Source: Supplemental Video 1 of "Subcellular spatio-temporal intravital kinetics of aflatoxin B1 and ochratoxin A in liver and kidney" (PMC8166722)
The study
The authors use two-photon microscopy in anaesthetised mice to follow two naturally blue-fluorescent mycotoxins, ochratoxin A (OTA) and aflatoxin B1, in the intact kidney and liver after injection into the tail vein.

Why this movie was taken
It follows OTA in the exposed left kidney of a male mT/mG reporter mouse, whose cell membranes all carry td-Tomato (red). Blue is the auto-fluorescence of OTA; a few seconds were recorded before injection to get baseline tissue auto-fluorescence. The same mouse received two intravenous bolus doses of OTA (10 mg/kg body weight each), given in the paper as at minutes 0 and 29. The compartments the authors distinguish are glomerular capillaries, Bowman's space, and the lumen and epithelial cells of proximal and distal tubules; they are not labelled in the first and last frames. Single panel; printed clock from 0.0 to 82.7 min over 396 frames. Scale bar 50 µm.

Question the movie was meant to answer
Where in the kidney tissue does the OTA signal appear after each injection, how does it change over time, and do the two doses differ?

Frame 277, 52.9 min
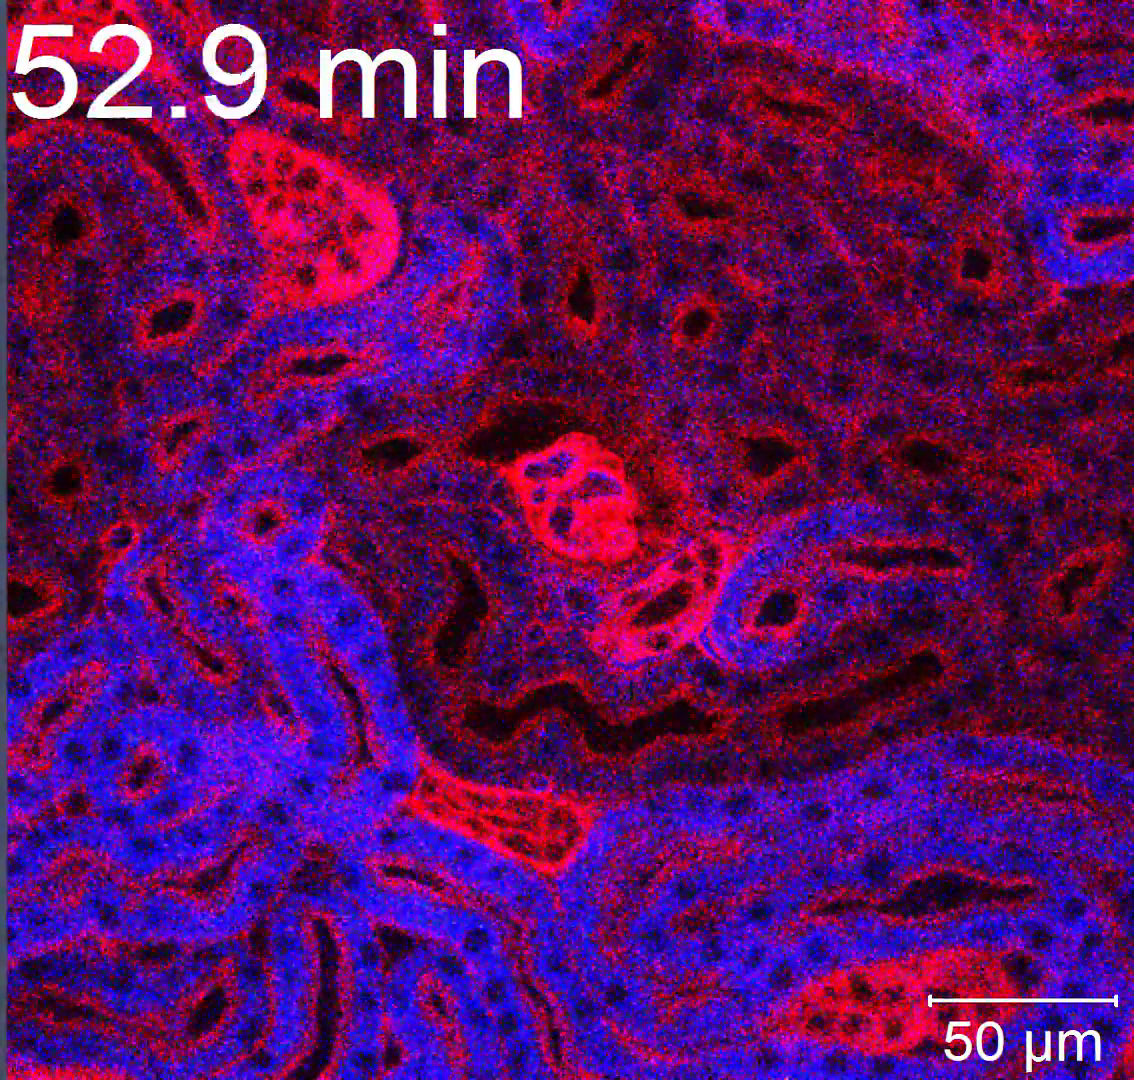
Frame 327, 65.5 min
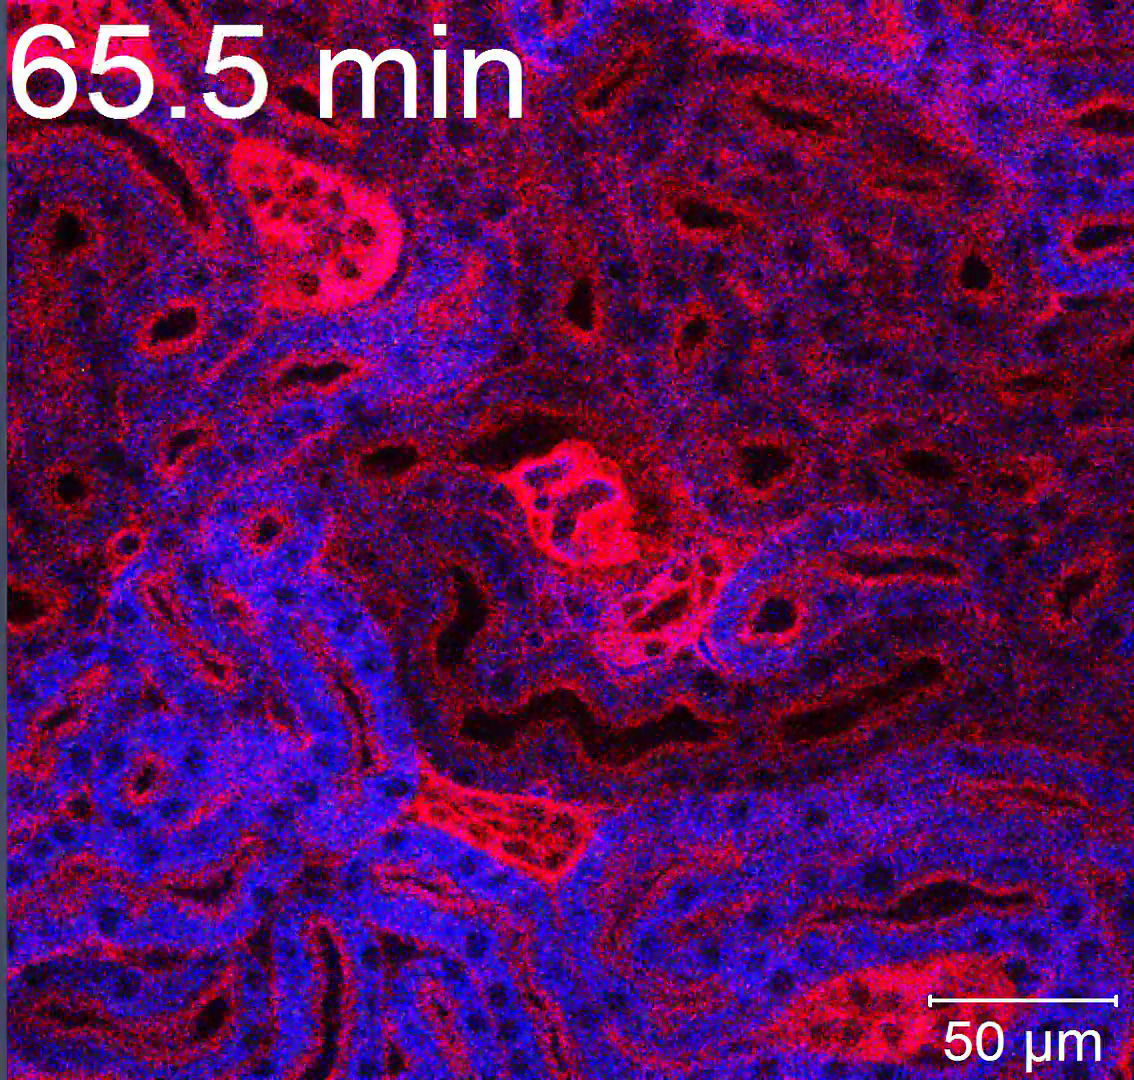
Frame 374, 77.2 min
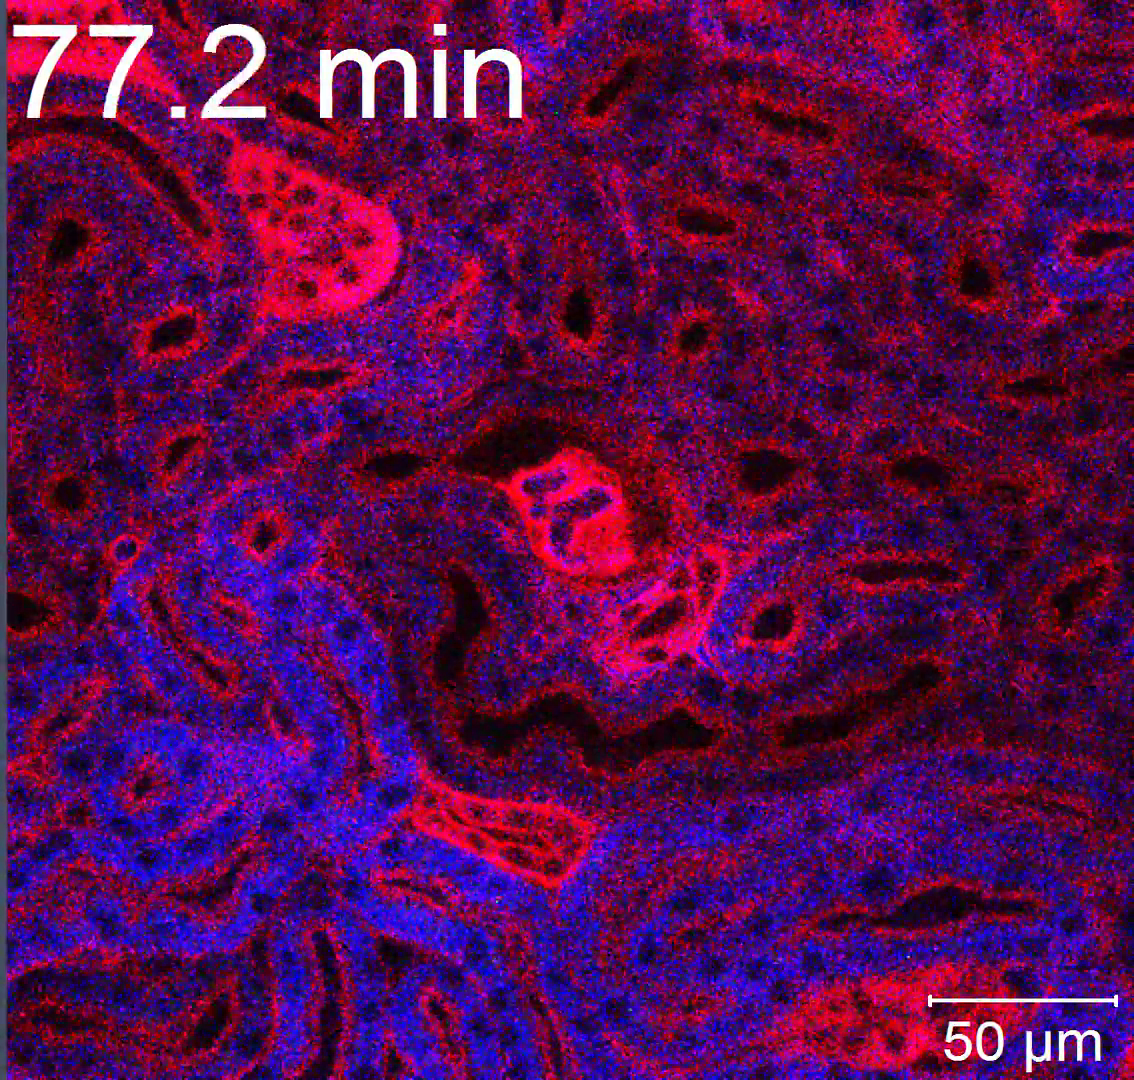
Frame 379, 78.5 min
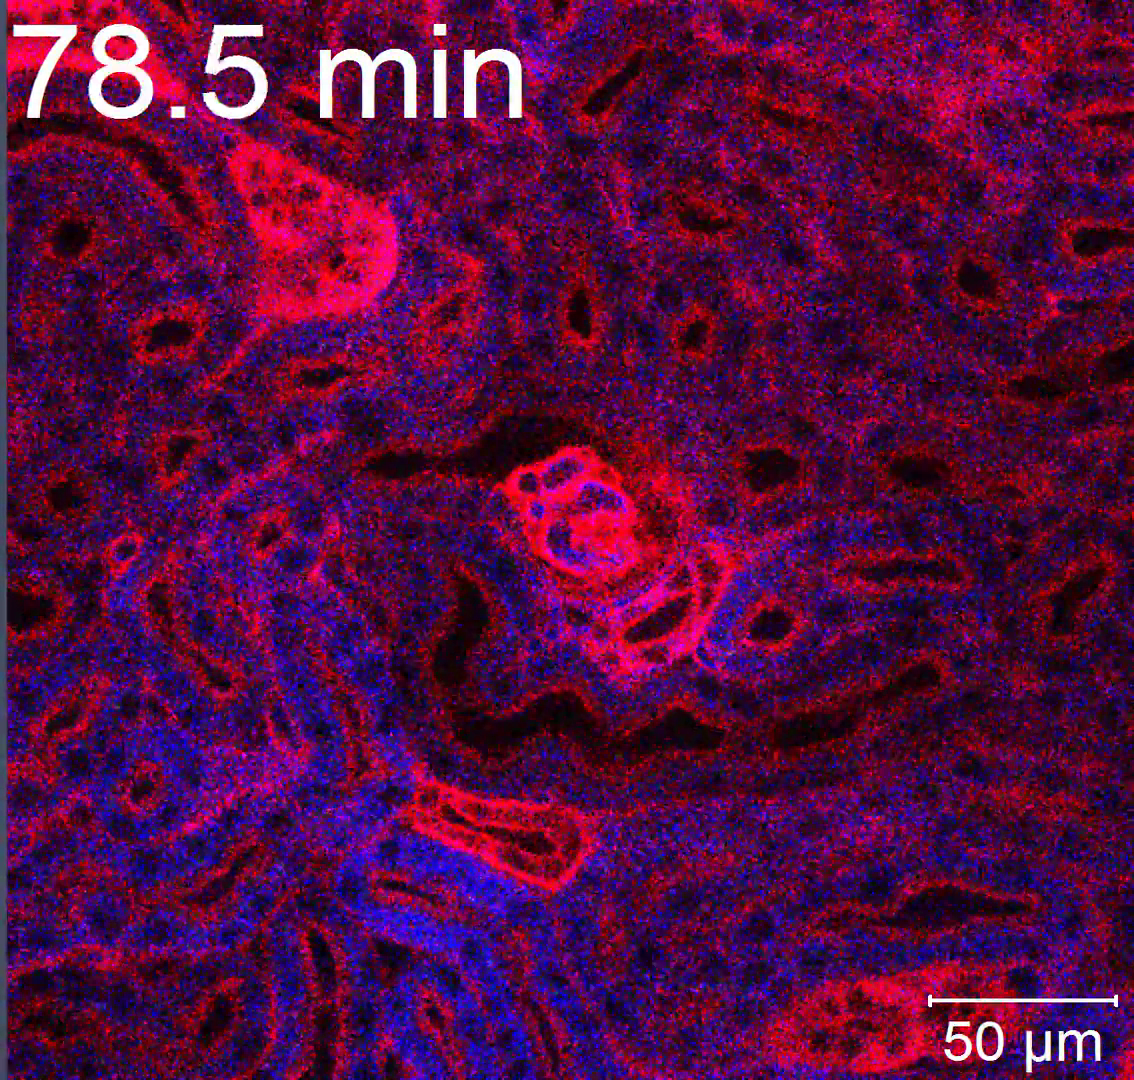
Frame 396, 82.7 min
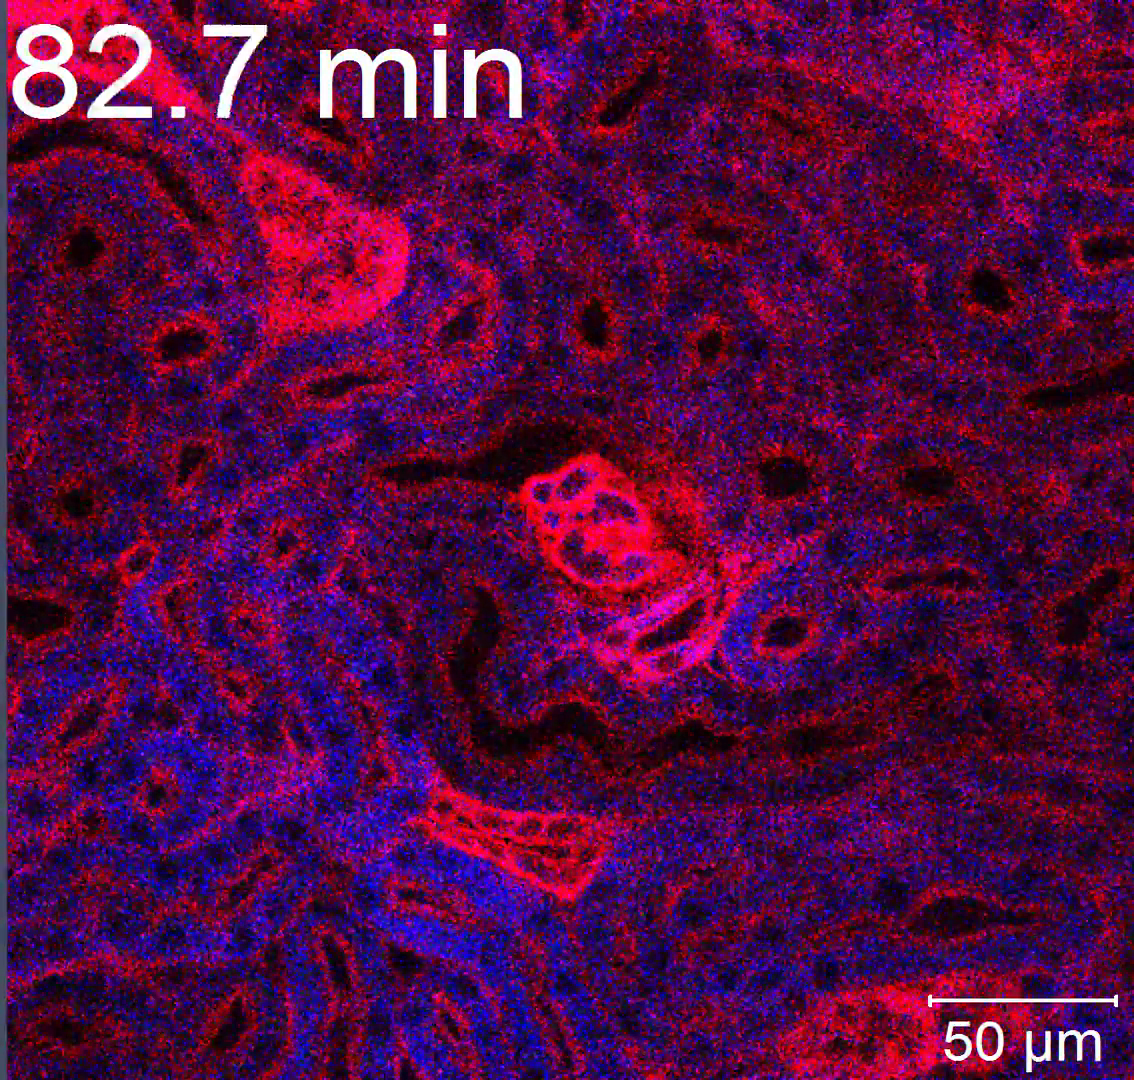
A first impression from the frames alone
Loaded tubules abruptly lose OTA signal about 47 min after dose two, then partly regain it with no described new dose. Seen: after tens of minutes of gentle decline, strong cytoplasmic signal at 77.0 min is mostly gone by 78.5-79.7 min and partly back by 82.7 min. Glomerular loops keep their OTA and td-Tomato stays strong. From 78.5 min the tuft section and the elongated Bowman's space look again like those at 29.7-32.7 min, around the second injection. Inference: an unrecorded handling event, injection, anaesthetic change or perfusion dip could have moved the tissue and also disturbed uptake or energy supply. The recovery would then show that the cell load is an actively maintained steady state and not trapped toxin. A pH effect on OTA fluorescence could mimic this. A depth shift contributes, but the accumulators stayed bright in that same tissue position at 31-37 min.

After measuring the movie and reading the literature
Kidney tubules suddenly lose toxin glow, partly regain
In one mouse, about 47 minutes after a second dose, kidney tubules that had held a fluorescent fungal toxin for over half an hour lost about three quarters of the extra glow in roughly three minutes, and most then brightened a little again; the loss is not just a focus change, but its cause is unknown.

The cause of this event cannot be tested from the movie: there is no flow, pH, z-stack or anaesthesia record, and my blood-flow test was uninformative. What can be checked is whether the event is there. It is, once, in one mouse.

Tubules still loaded after the second ochratoxin A dose decline gently until 77 min, then lose much of their remaining signal in about three minutes. Left coils fall from 139 to 79 display units, the long lower tubule from 114 to 62, weak tubules only from 71 to 66. Divided into blocks, 96 of 100 accumulator blocks fall more than 20%, against 3 of 32 weak blocks. The left-coil rate is about forty times that at 60-75 min and nearly four times clearance after the first dose. The central band holds on about a minute longer.

Depth change contributes, because the tissue slides to another plane meanwhile. But in a similar plane at 40-42 min, 99 of 100 accumulator blocks were over 1.5 times brighter than at 80 min (red correlation 0.92 between frames 228 and 389), and moving into that plane cost only 12-20%. Laser change and bleaching do not fit, although red also drifts down slightly.

The regain is weaker than first stated. It beats ordinary fluctuation clearly in 4 of 6 regions, marginally in one and not in the upper loop. About half lies in two single-frame steps at 386 and 391, where plane or gain changed; three regions slip back after 391. Left coils and central band still gain about 10 units each between the steps.

Several causes fit. A transient disturbance of perfusion, anaesthesia or handling leads at about 40%; isoflurane was used in recordings over an hour, time unstated. Acidification dimming the toxin (phenol pKa about 7.2), or saturated export finally completing, each get about 20%; depth as main cause gets 15%. The first reader's 'actively maintained steady state' is possible and not demonstrated.

The paper already draws the event. Fig. 2e shows the distal-cell curve plunging at its right edge with a small upward hook, but the text mentions only higher uptake and delayed clearance. Fig. 1 has only early stills and Fig. 6 another toxin. No second kidney OTA movie exists; three other movies show no comparable collapse and are weak controls. The group's later study describes weak and strong tubule classes, with no abrupt loss in the passages I read. Its use is as a caution: the end of that published curve is not simple clearance.

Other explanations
1. Intracellular pH fall dimming OTA: about 20%. For: OTA phenol pKa is about 7.2 (paper Table 1), so acidification would lower the fluorescent dianion (inference); reversible. Against: a 75% loss needs a large pH fall; staggered order. Not testable.
2. Depth or focal shift as main cause of the loss: about 15%; certain contributor, and possibly most of the regain. For: red correlation to frame 365 falls from 0.95 (frame 377) to 0.81 (frame 389); steps at 386 and 391. Against: 99 of 100 accumulator blocks far brighter in a similar plane at 227-232; that earlier jump cost only 12-20%; weak tubules hardly change.
3. Saturated export finally completing: about 20%. For: rank correlation 0.32 between drop time and dose-1 clearance time (pixels not independent), central band last both times; regain is weak in some regions. Against: 3-4 times faster than after dose 1 in the left coils; regain in left coils and central band.
4. Laser, detector, display change or bleaching: under 5%. Red and weak-tubule blue do not follow the loss, though both drift down slightly; a small global change at 386-391 is possible.
5. Unreported third OTA injection: under 5%. No vascular pulse.

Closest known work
Nearest is the source, PMC8166722 (opened): the same movie, with drop and hook drawn in Fig. 2e and the text silent. Left as new: only the plane control, the stagger between tubules and the partial regain per region.
PMC9525345 (opened, passages): same group, kidney OTA at 5 mg/kg, wild-type and albumin-knockout mice, maintenance isoflurane; weak 'tubules A', strong 'tubules B'; no abrupt reversible loss in the passages read.
PMC12655426 (opened, passages): human OAT1, OAT3, OAT4 and OATP1A2 carry OTA; cell assays.
PMC10607849 (opened, passages): review; OAT1/3 exchange depends on alpha-ketoglutarate and falls when respiration does; not OTA imaging.
PMC3966241 (search result only): PAH extraction and Oat1/3 expression impaired after renal ischaemia; expression-based.
Searches in checks found no paper on a minutes-long reversible loss of tubular OTA.

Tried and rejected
Blood-flow speckle in capillaries: near zero before, during and after, no positive control, uninformative. Weak-tubule blue as NAD(P)H readout of ischaemia: no rise (72, 68, 60, 68), which goes against ischaemia if taken at face value, but the paper's 780 nm excitation is poor for NAD(P)H. Plasma-only tuft mask: probably included Bowman's space; its values rose similarly at the 40.5 min plane jump, so the small tuft rise at 77.7-79 min is probably a plane effect. Lumen widening by dark area: confounded by blue loss. Regain tested against a quiet stretch: fails in upper loop, marginal in right loop, and about half lies in two plane or gain steps.

